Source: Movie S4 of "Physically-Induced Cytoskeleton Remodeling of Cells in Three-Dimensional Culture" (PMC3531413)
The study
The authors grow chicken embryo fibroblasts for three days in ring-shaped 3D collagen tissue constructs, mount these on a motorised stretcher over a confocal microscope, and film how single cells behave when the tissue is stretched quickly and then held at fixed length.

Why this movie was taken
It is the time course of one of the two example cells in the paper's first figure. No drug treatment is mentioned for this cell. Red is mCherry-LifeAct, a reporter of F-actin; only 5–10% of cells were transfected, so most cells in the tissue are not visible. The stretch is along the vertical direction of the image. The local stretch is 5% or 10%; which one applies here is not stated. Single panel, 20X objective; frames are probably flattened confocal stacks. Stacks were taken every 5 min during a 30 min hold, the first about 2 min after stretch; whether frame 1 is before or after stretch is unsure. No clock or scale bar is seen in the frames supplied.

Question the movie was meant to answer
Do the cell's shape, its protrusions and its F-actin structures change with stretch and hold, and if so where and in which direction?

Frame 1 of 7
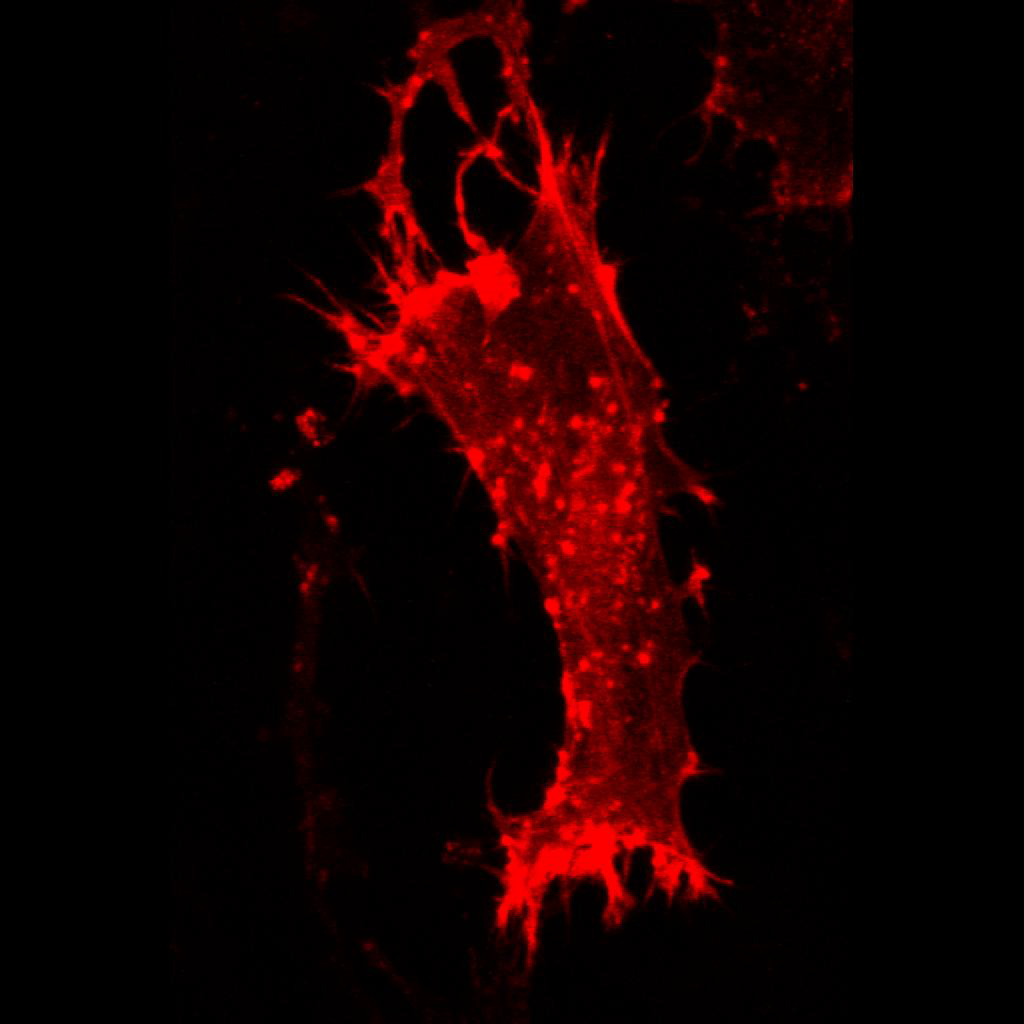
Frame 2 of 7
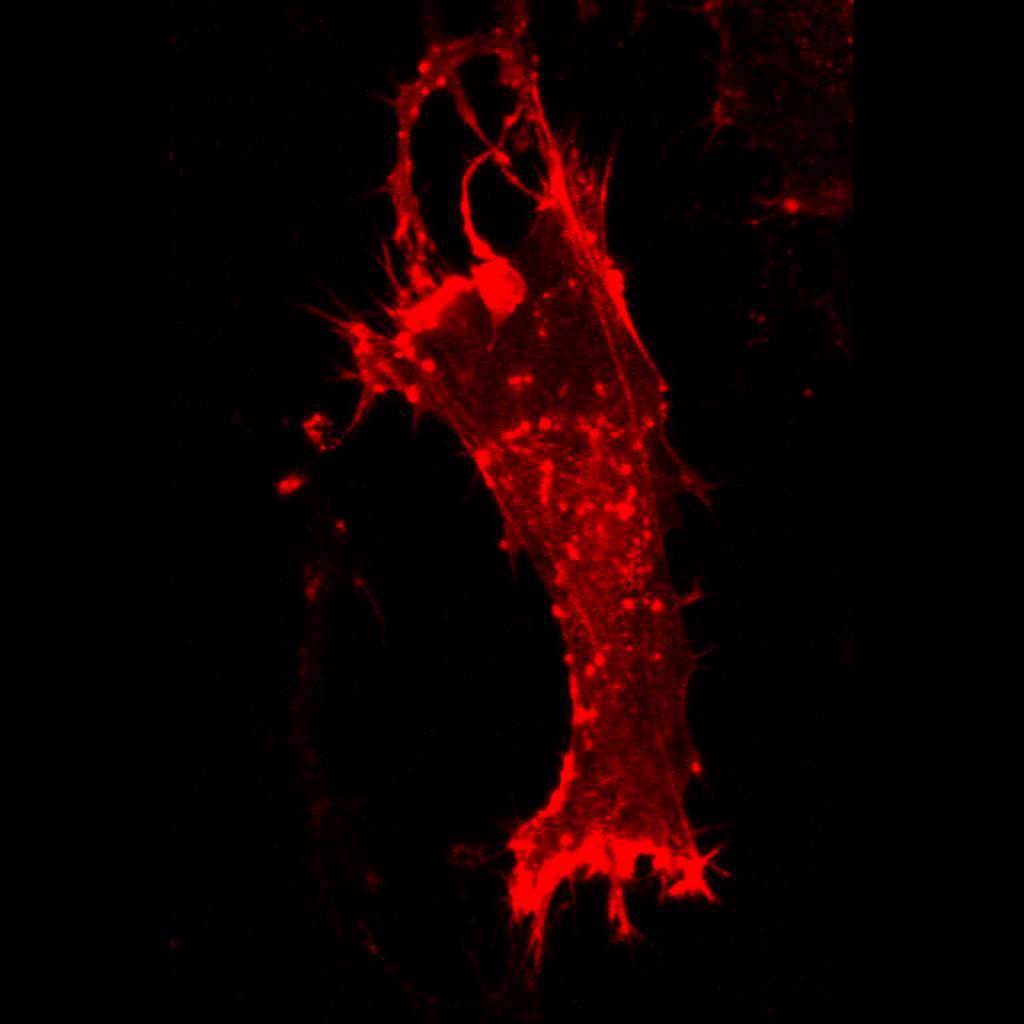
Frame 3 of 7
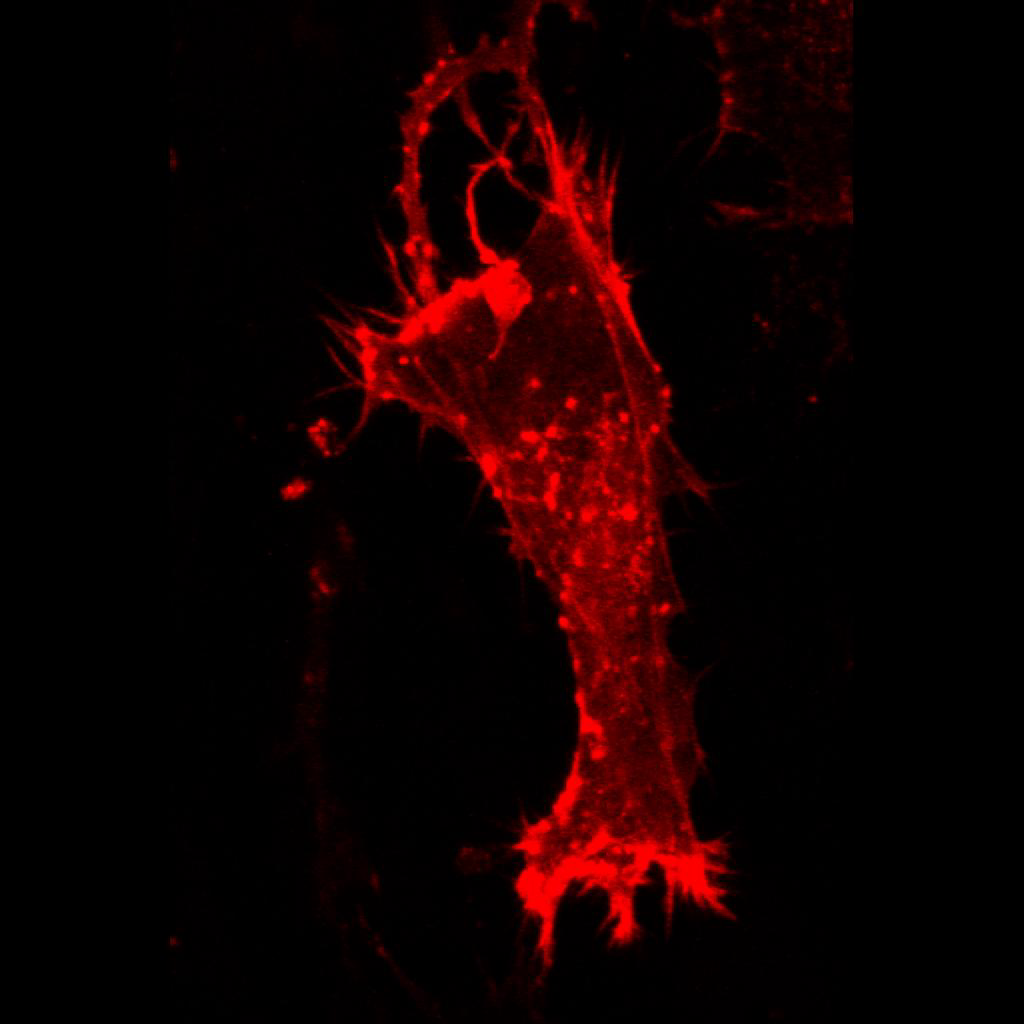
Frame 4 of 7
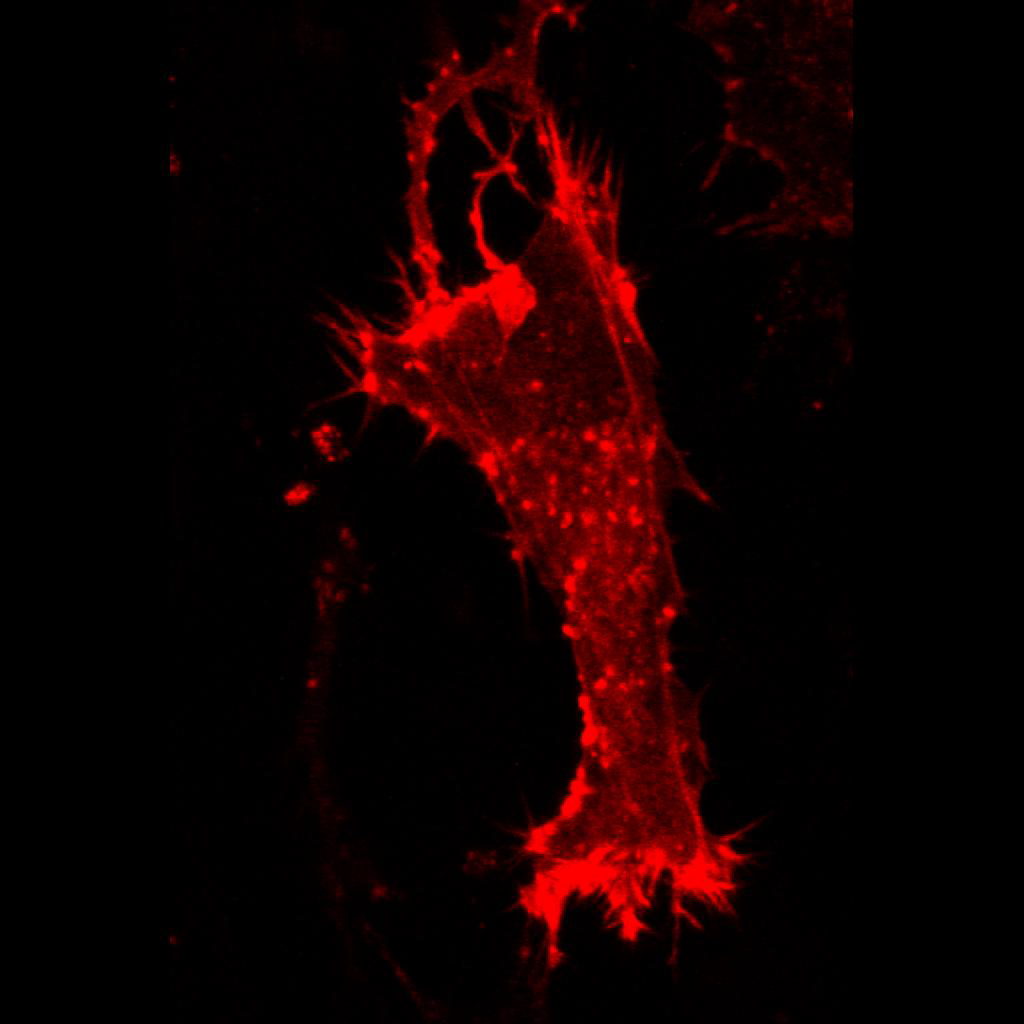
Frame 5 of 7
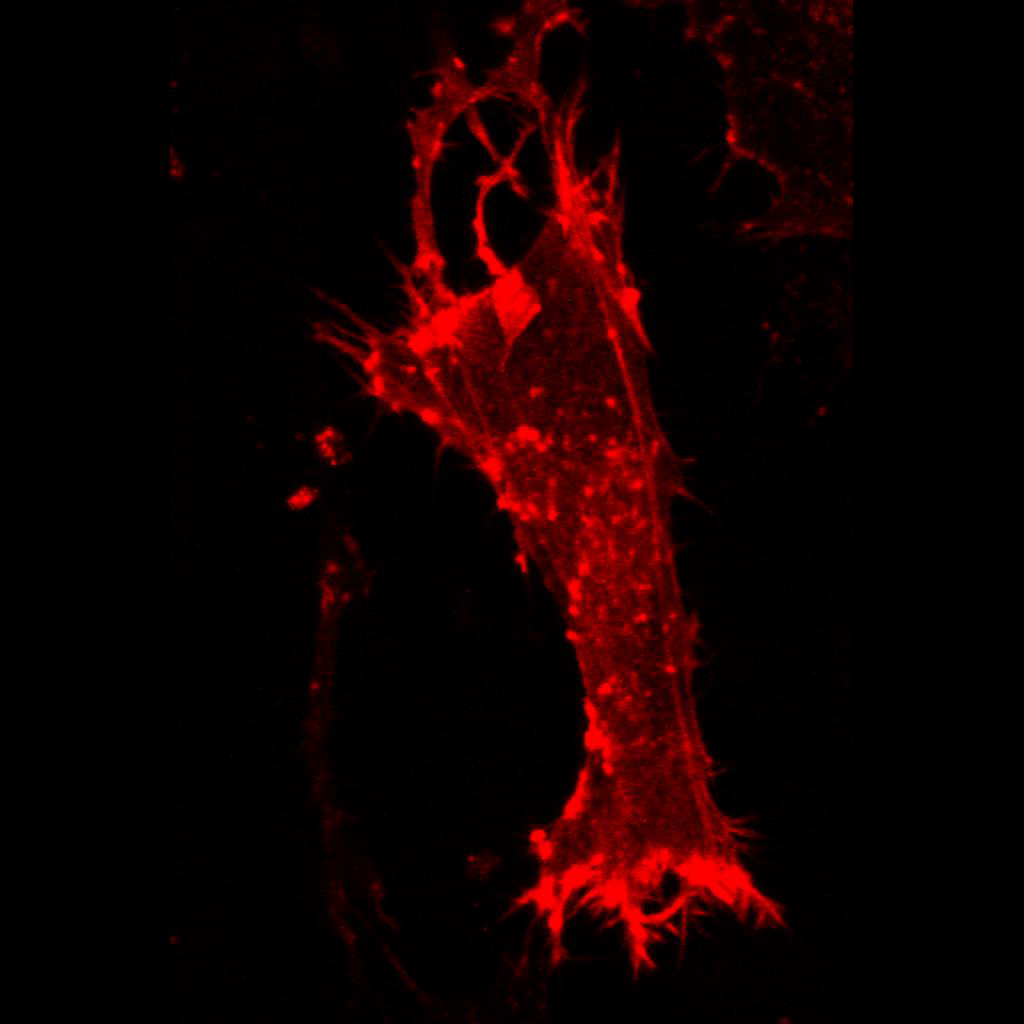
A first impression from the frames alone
The long flank fibre seems to appear as two end segments that later join, while the scalloped margin beside it loses its side contacts. Frames: early on, a bundle is clear only near the branched end (frames 1-2) and a short line appears separately near the blunt-end corner (frames 2-3). The middle fills in over frames 4-6, and by frame 7 the lines run almost end to end. Over the same frames the flank knobs become spikes and then mostly shrink, and the scalloped edge becomes straighter. Known: stress fibres can form by joining of shorter bundles and strengthen under tension between adhesions. Inference: losing side contacts may move load from many short arcs onto one long span, so release at the side and reinforcement along the axis could be one process. A slow focus change could imitate the filling in.

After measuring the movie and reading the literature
Long cell-edge actin fibre fills in from ends
In one cell (1 of 5 movies looked at) held in a collagen gel, a long actin fibre along one side is clear first near its two ends and shows a clear middle only later, while the scalloped edge beside it straightens; whether either change causes the other is untested.

What cannot be settled comes first. The idea that losing side contacts shifts load onto the fibre needs labelled adhesions and myosin, z-stacks, faster sampling and more cells. None is available. The one order test that could be run favoured neither sequence. This is one flank of one cell, and 0 of 4 other movies examined repeat it, though few could.

A fibroblast in a collagen tissue, labelled for F-actin, begins with a scalloped right margin bearing side knobs and ends with a nearly straight edge and long fibres just inside it. After drift correction I traced the path and compared line strength with shifted lines inside the cell. The ends are stronger first. The middle is flat for three frames at about 2.5 and reaches 5.7 by frame 7, while the margin straightens in every frame, its contour-to-chord ratio falling from 1.35 to 1.05.

Several measurements narrow this. The upper end gains by about the same factor as the middle, so part of the gain is general. The gap that is truly near background is short. The line stays weak at some lower positions in frame 7, and the lower end fades as the corner spreads. In frame 4 part of the apparent middle is the cell's own edge, and the margin outside the fibre is partly regained later. Spike counts are noisy.

Focus change is unlikely, since frames are flattened stacks and sharpness is constant. A faint fibre present throughout, unmasked as the cell body thins, is a serious rival. No clear stretch step lies between frames, and the pre-stretch cell in Movie S2 also appears to gain an axial line, so stretch is not shown to be the cause.

The paper already reports this fibre: Figure 1B label 5 marks its thickening, and the text says a nearby actin reservoir appears to feed it. What I read does not describe ends-first order or flank straightening. In flat culture, arcs tied to several adhesions keep only those at their ends, and forming bundles held by several adhesions resolve to two by a tug-of-war. The best reading is a single 3D example of known stress-fibre maturation. What remains new is only the order along this fibre, with edge arcs and actin clumps lying in the gap before it is complete.

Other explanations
(a) A faint full-length fibre present throughout, brightening along its length and unmasked in the middle as the overlay thins: about 25%. For: similar fold gain at upper end and middle, weak line above most null lines in bins 540-580 early; bright thick body in frame 1, background falls 17%. Against: at y 680-760 only weak faint streaks are seen in frames 1-3; the middle is flat while the upper end rises in frame 2. (b) Slow focus change: about 5%. Against: collapsed stacks through the cell, sharpness flat. A local depth change is not excluded. (c) Growth from the end anchorages, or clump-fed polymerisation as the authors propose, without joining: about 20%; 5-min sampling cannot separate it from joining. (d) Stretch response versus spontaneous remodelling (a separate question): undecided. No clear stretch step lies inside the movie and S2 appears to gain an axial line without stretch. The strain fit mixes cell contraction with matrix strain and gave no clean positive in S1, whose frame 1 is pre-stretch, so it cannot say whether frame 1 is before or after stretch.

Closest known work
Nearest opened: PMC4714978 (passages). In U2OS cells, arcs fuse laterally into ventral stress fibres; a maturing arc is connected to several dorsal fibres and adhesions but only those at its ends are used, and other dorsal fibres and adhesions are followed to disassembly. Same logic of side attachments lost as one end-to-end bundle matures; differs in 2D, arcs, no tissue stretch. PMC7877910 (passages): cortical stress fibres form from myosin-driven clusters without elongating from adhesions; intermediates may be engaged by more than two adhesions until two dominate. Resembles clumps lying in the gap; differs in 2D ventral cortex with labelled adhesions. PMC3531413 (source, opened): same fibre, growth reported; order along it not described. PMC7203149 (search listing only, not opened): remodelling under acute stretch in 3D microtissues. Left as new: only the order along one fibre beside a straightening flank in one cell in a 3D tissue.

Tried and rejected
Parallel free-path null: its paths were pulled onto the fibre; replaced by fixed shifted lines, of which there are only 9, so its fractions are coarse. Lag tests: no significant order, no positive control, so uninformative. Frame 4 middle values: rejected as fibre because the path follows the edge. Punctum width as focus gauge: too noisy, and the debrisB seed missed its target. Fitted strain as stretch detector: not validated by S1. Cell narrowing as the cause of straightening: mean width falls 162 to 150 px at frame 2 and then stays 145-151 px while straightening continues.

